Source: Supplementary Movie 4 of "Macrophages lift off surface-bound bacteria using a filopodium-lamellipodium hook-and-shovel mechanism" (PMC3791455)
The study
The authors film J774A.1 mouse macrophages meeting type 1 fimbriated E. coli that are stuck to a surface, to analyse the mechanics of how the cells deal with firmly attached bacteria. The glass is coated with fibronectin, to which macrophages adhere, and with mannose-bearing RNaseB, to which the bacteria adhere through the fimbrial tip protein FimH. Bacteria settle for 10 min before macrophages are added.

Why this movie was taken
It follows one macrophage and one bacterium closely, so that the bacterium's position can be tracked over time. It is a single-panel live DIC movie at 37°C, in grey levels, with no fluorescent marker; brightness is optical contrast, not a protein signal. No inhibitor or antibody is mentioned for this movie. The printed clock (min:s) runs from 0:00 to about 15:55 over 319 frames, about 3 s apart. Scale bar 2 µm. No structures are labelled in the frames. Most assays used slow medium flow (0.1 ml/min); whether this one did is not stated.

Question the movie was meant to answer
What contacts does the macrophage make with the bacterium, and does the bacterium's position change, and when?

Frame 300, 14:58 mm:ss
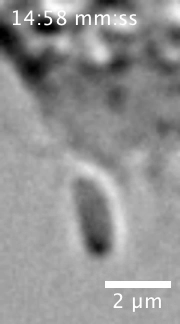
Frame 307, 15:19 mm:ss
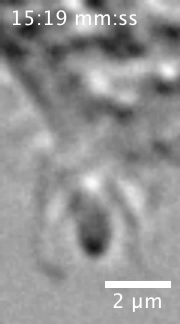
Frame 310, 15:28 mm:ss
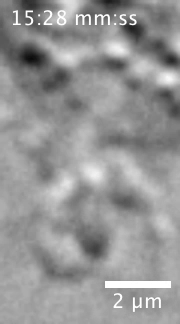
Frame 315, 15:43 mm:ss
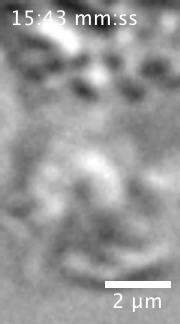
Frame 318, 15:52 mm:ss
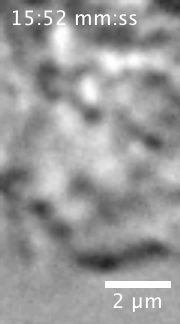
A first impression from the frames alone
Wrapping starts as a loose pincer standing off the rod and only later draws in. Seen: two thin arms flank the rod with a gap of about 0.5-1 µm. One passes the far pole at roughly 0.2 µm/s, curves around it, then draws in by 15:31-15:34. A separate rim then appears about 1 µm beyond the pole. Established: receptor zippering predicts membrane closely following the particle, whereas ruffle-driven or macropinocytic uptake can be spacious. Inference: the arms may crawl on fibronectin around the anchored prey, using the substrate rather than the bacterial surface as their track. That would be a distinct solution for surface-bound targets.

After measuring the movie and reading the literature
Macrophage surrounds a stuck bacterium from a distance
In one close-up movie, a mouse macrophage about to swallow a bacterium stuck to glass sends out thin margins that run roughly a micrometre from its sides, and one passes its far end before closing; the likeliest reading is the edge of the 'shovel' sheet the authors already proposed.

What cannot be tested here comes first: this DIC movie carries no height and no membrane marker, so whether the arms touch glass, or follow fibronectin, is unknown.

What is seen is solid for one event. A macrophage that had only touched a glued-down E. coli for about fourteen minutes swallows it in about a minute, beginning at a distance. From frame 304 a dark arm runs down the left flank, where the same measure finds almost nothing in frames 280-300. Its front covers 1.5 um in 9 s, passes the far pole between frames 305 and 306 and hooks beneath it. In 21 of 25 measured rows the arm lies 0.73-1.36 um from the rod's edge; two rows are at background and two failed. The right side reads 0.4-1.3 um but has a dirtier background. The hook joins the far pole at 310-311, and another rim follows about 1 um beyond. Against a purely loose wrap, inner dark lines hug the near half from frame 307 and the visible rod shortens from 2.7 to 1.9 um.

Flanking arms with a gap occur in 2 of 2 close-up uptakes. The margin overtakes the pole while standing off in only 1 of 2: in movie 5 the arm meets the rod's far half first. In movie 1 a sheet edge advances 2-4 um beyond one rod, which had already pivoted. Filopodium-only movie 6 lacks arms; movies 2 and 3 are too coarse.

The likeliest reading, inferred, is that the arms are the sides of the lamellipodium the authors call the shovel. In other cells their SEM shows a lamella extending beyond a tethered rod and IRM puts membrane beneath; their scheme draws a substrate-attached sheet going past the rod before the cup forms. Changing texture in the gap fits a sheet but is confounded by the passing arm. The main rival, upright ruffles or a spacious cup, is documented in macrophages and suits movie 5's thick arms.

Fig. 2a prints an arm-stage frame of this event, but the paper plots and describes the bacterium's displacement, not the membrane's path. The substrate-borne idea is thus the paper's own. What remains new is small: a measured lateral gap, and one case of the far pole being overtaken. My searches were limited and found no such measurement around anchored prey. Imaging membrane and glass contact during the arm stage would decide between sheet and ruffle.

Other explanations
(1) Upright ruffle walls or a spacious, ruffle-driven cup above the glass, about 32%. For: movie 5's thick dark-bright arms, ruffling and vesicles in movie 1, published ruffles rolling over particles. Against: movie 1's flat-looking sheet edge and the source's SEM and IRM of an underlying lamella (other cells). Can coexist with the best explanation.
(2) Tight zipper already on the rod, invisible in DIC, as sole explanation, about 4%. For: inner lines and rod shortening. Against: the outer arms exist regardless and pass the pole. As a partial, simultaneous process it is quite possible.
(3) Independent filopodia bending round the rod, about 3%: single arms are thin in single frames, but broaden into a cup in 10-20 s.
(4) Optical or processing artefact, <1%: absent in frames 280-300 by the same measure, present in consecutive frames, flanking arms also in movie 5.

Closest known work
Nearest: PMC3791455 (source, opened): same event and cells; sheet under the rod before the cup. Left as new: only the measured lateral gap and, in one event, the margin passing the far pole first.
PMC7948798 (opened by passages): live 3D imaging of macrophage cups arising from ruffles that extend and roll over particles, often hood-like. Same: uptake not only by close zippering. Differs: opsonised red cells; no gap around anchored prey in the passages read.
PMC3029235 (opened by passages): thin lamella embracing antibody beads versus thick protrusion and outward push with zymosan. Similar: outward push of the target before uptake. Differs: pipette-held neutrophils.
PMC3022777 (opened by passages): Dictyostelium cup conforming closely to the particle; contrasting case.
PMC11410268 (opened by passages): UPEC shape and engulfment; cites the source, nothing on this in the passages found.
PMC8191298, PMC12402336: seen only in search results.

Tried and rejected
My first draft said the movie 1 rod stayed in place as the sheet passed; tracking shows it had pivoted about 18 degrees first, so that claim is withdrawn. It also gave movie 5's gap from dark line to dark line as if from the rod's edge; corrected. Generalising 'overtakes the far pole' to all events is rejected: movie 5 does not follow it. Sheet-fill test by frame-to-frame change: raised in the gap but confounded. Automated gap rows that merge arm and rod were dropped. 'Purely loose at first' is weakened by inner lines and rod shortening. Movies 2 and 3 are too coarse; the late rim is partly hidden by the scale bar.

